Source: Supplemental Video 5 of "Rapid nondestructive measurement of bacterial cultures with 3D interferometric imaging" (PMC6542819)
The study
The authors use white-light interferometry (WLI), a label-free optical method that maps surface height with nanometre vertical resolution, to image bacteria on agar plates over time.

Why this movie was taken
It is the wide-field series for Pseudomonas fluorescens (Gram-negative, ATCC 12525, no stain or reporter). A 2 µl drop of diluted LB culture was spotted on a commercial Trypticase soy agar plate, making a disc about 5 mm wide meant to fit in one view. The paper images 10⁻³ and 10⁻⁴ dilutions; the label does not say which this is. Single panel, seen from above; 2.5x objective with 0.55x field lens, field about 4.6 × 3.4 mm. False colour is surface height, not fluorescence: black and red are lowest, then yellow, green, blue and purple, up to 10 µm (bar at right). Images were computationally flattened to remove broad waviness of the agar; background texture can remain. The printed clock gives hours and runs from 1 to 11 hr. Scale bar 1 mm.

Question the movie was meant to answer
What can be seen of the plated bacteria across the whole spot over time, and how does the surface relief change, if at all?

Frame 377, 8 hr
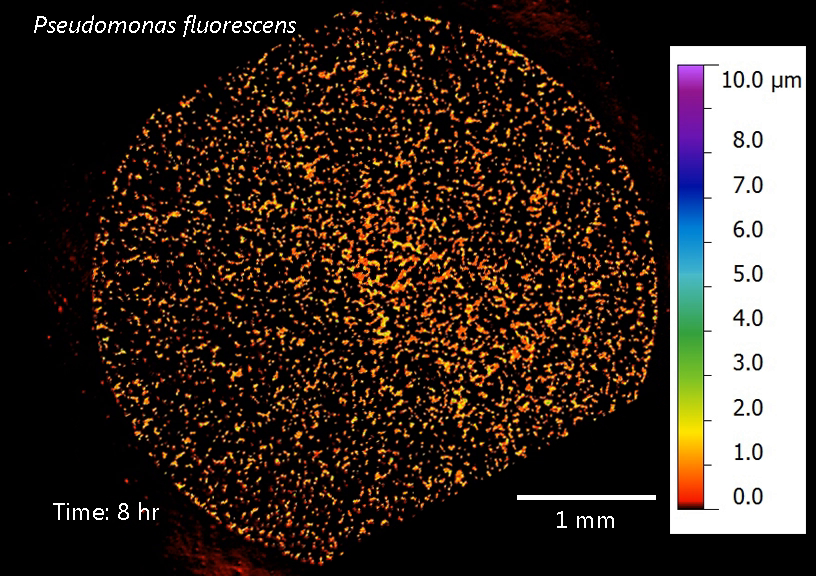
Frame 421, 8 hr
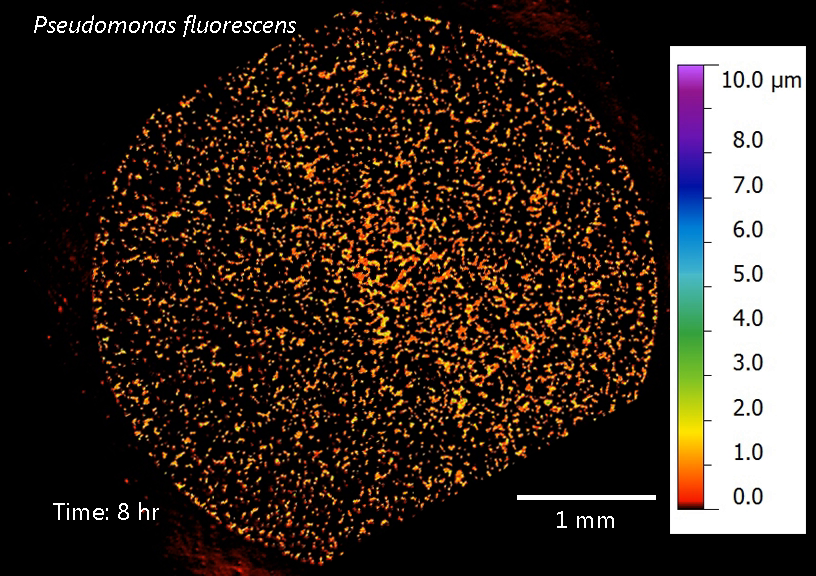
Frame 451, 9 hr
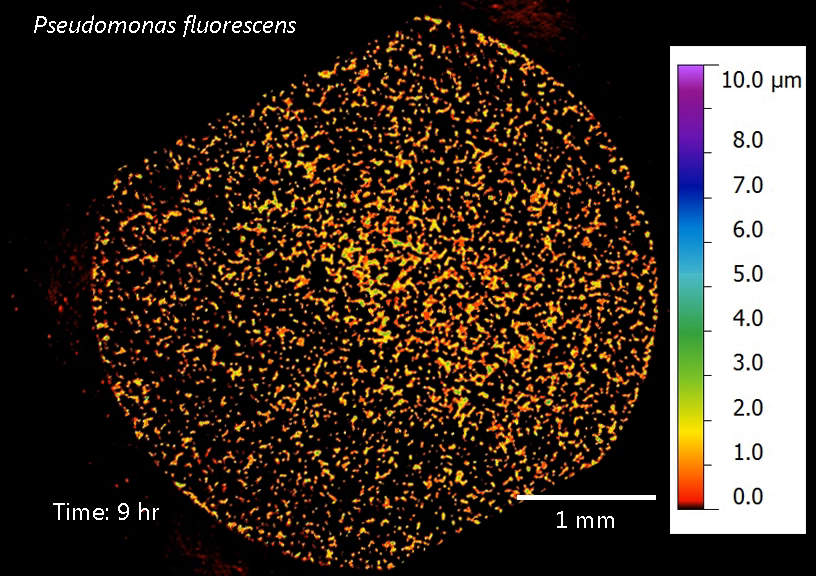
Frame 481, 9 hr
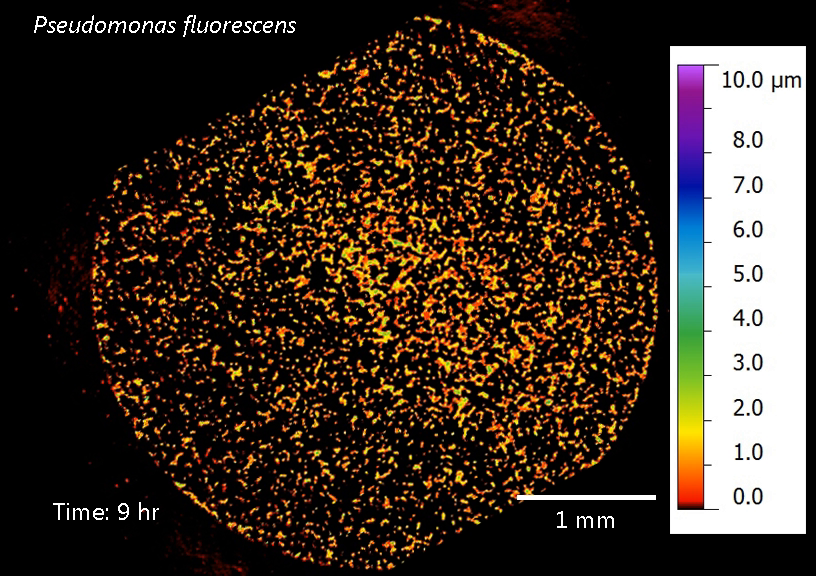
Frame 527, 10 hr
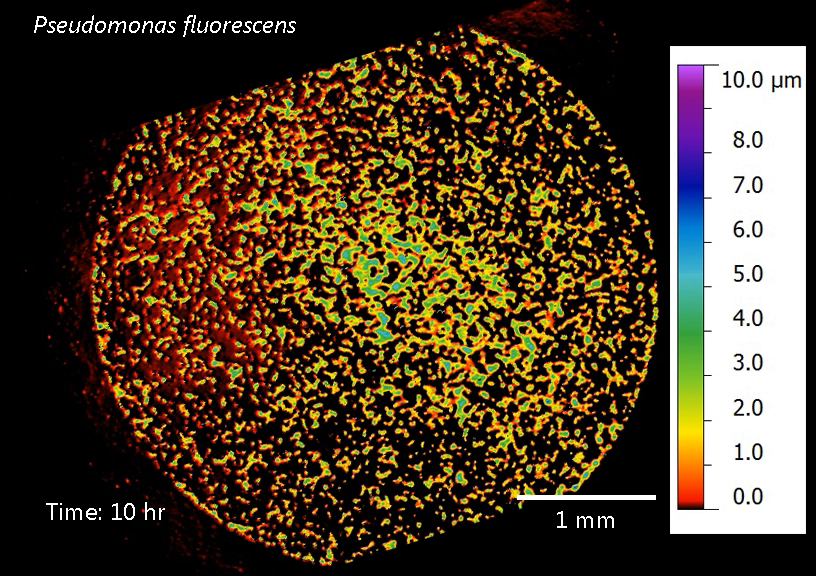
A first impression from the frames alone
The widest merged patches look no taller, or even lower, than narrow colonies at 7-8 hr, then become the tallest by 10-11 hr. Seen: when colonies first merge, several broad central patches show interiors at or below about 1 µm, while neighbouring narrow strands and small colonies reach about 1-1.5 µm. By 10-11 hr the height order has reversed and broad patches dominate. At least one low central patch at 8 hr appears to lie where one of the tallest spots stands at 11 hr. If crowding simply forced cells upward on contact, broad patches should lead from the start. Inference: there may be a delayed switch, in which a flat sheet builds up lateral stress and then layers quickly. Alternatives: interferometric overshoot at edges of steps about 1 µm high, reflection from the agar through a thin transparent cell sheet, or flattening that subtracts height from broad objects.

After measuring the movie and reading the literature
Some newly merged bacterial patches start low, later tower
In one film of Pseudomonas, 28 of 82 broad merged patches read unusually low at 8 hours, and as a group they stood taller than nearby narrow strands by 10-11 hours, most simply because they had only recently filled in, though coarse optics may create part of the early dip.

A spot of Pseudomonas fluorescens grows from dots into a branching network. The first reader saw broad merged patches look low at 7-8 hr and tallest by 10-11 hr. This is one movie of nine still height maps, and the tests that would settle the matter, unflattened or high-magnification maps, do not exist.

The claim must be narrowed. At 8 hr, 28 of 82 broad patches are low (median 0.80 µm), but 33 are high (1.66 µm) and only 37 lie below their narrow neighbours. The widest ridges as a class read 0.88 against 1.39 µm at three of four thresholds; the strictest left five objects. The three very widest points are high. At 7 hr only four of seven broad patches are low, and three of those rose past narrow strands within an hour.

The reversal holds for the low group in medians: behind at 8 and 9 hr, ahead at 10 hr (3.04 vs 2.76 µm) and 11 hr (5.05 vs 3.93 µm). Of its ten largest patches, all trailed their own neighbours at 8 hr, and all exceeded the group's neighbour median at 11 hr. From equal 8 hr height, wide spots end at 5.26 µm and narrow ones at 2.92 µm.

History separates low from high patches better than width. Ground covered since 6 hr reads about 1.5-1.6 µm at 8 hr; ground first covered at 8 hr reads 0.8-1.0 µm. Seventeen of 27 low cores, but 3 of 30 high ones, were below 0.4 µm an hour earlier. The simplest reading is that merging first fills gaps thinly and interiors then thicken. The layers, the stress and the upward growth are untested.

Several measurements go against this. In the middle range of 7 hr height, history does not separate the classes (9 low, 8 high). Patches low at 9 hr had not risen since 8 hr. A width penalty remains after adjustment. The test is partly circular, since taller ground is detected sooner. Bacillus showed no such deficit at 7-8 hr.

Instrument effects stay open. Small colonies and gaps may blend within 7.2 µm pixels. Rims exceed cores in four of four low patches at 7 hr and seven of the ten largest at 8 hr, as edge overshoot predicts, although equally wide high patches show the opposite. The differing height bars of the movie and Fig. 6 make layer counts unsafe.

Flat merging followed by layering at the collision site is known in E. coli. This is a modest new case, limited by optics.

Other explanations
1. Unresolved mixing of small colonies and agar gaps in 7.2 µm pixels: 25%. For: serrated, speckled low patches; slightly more 7 hr peaks (4 vs 3, p=0.09). Against: several look evenly filled. Decisive test, a higher-magnification map, does not exist; a blur simulation was not run.

2. Edge overshoot or steep-slope error: 15%, more than in my first version. For: rims exceed cores in 4 of 4 low patches at 7 hr (0.94 vs 0.76), in 7 of the 10 largest at 8 hr, and in the 9 hr medians (0.99 vs 0.82); NA is 0.07 and the paper names batwing and slope artefacts. Against: at 8 hr the excess is small in the median (0.86 vs 0.80), and 33 equally wide patches read 1.66 with lower rims (1.29).

3. Flattening: 5%. Against: narrow-strand height hardly follows local coverage (rho -0.09), high and low patches intermix, and only planar or cylindrical levelling is described. No unflattened map to settle it.

4. Reflection from beneath a thin transparent sheet, or fringe error: 5%. Not testable without raw fringes.

5. Delayed stress-driven switch: 5%. For: equal-height wide spots later outgrow narrow ones, and some low patches stall at 8-9 hr. Against: 33 of 82 broad patches had doubled by 8 hr, 3 of the 4 low 7 hr patches rose within an hour, and low 8 hr patches remain below high ones at 11 hr (5.05 vs 7.15). Stress is unmeasured.

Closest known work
Nearest: PMC4208374 (opened at passages). E. coli microcolonies under agarose grow flat, then add a second layer; when colonies collide, the layer starts at the collision site on ground previously unoccupied. Same: merge flat, layer later. Differs: confined E. coli, confocal. Left as new: only a P. fluorescens example on open agar across a whole spot, with low merged patches later passing narrow strands.
PMC3498271 (opened at passages): E. coli O157 monolayer becomes multilayer in the centre, with a rim about 20 µm wide. Single colonies.
PMC6411370 (opened at passages): E. coli on hard agar buckles at about 75 µm radius, then height rises. Isolated colony.
PMC7070081 (opened at passages): merging S. mutans microcolonies keep their growth rate; no early height deficit in the passages read.
PMC12106844 (abstract only): verticalization of interior E. coli cells.

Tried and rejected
Nearest-RGB decoding at 7-8 hr gave false greens (chroma dilution), replaced by luma and hue. A first luma lookup failed on a white palette row, corrected in a check. Area vs 90th-percentile height was dropped for edge-colour errors. The local-coverage test of flattening found little. The rim test of overshoot was mixed and is not a rejection. Late BT frames were dropped. Not run: blur-mixing simulation, full per-patch overtaking count, known-height positive control for the rim and flattening tests.

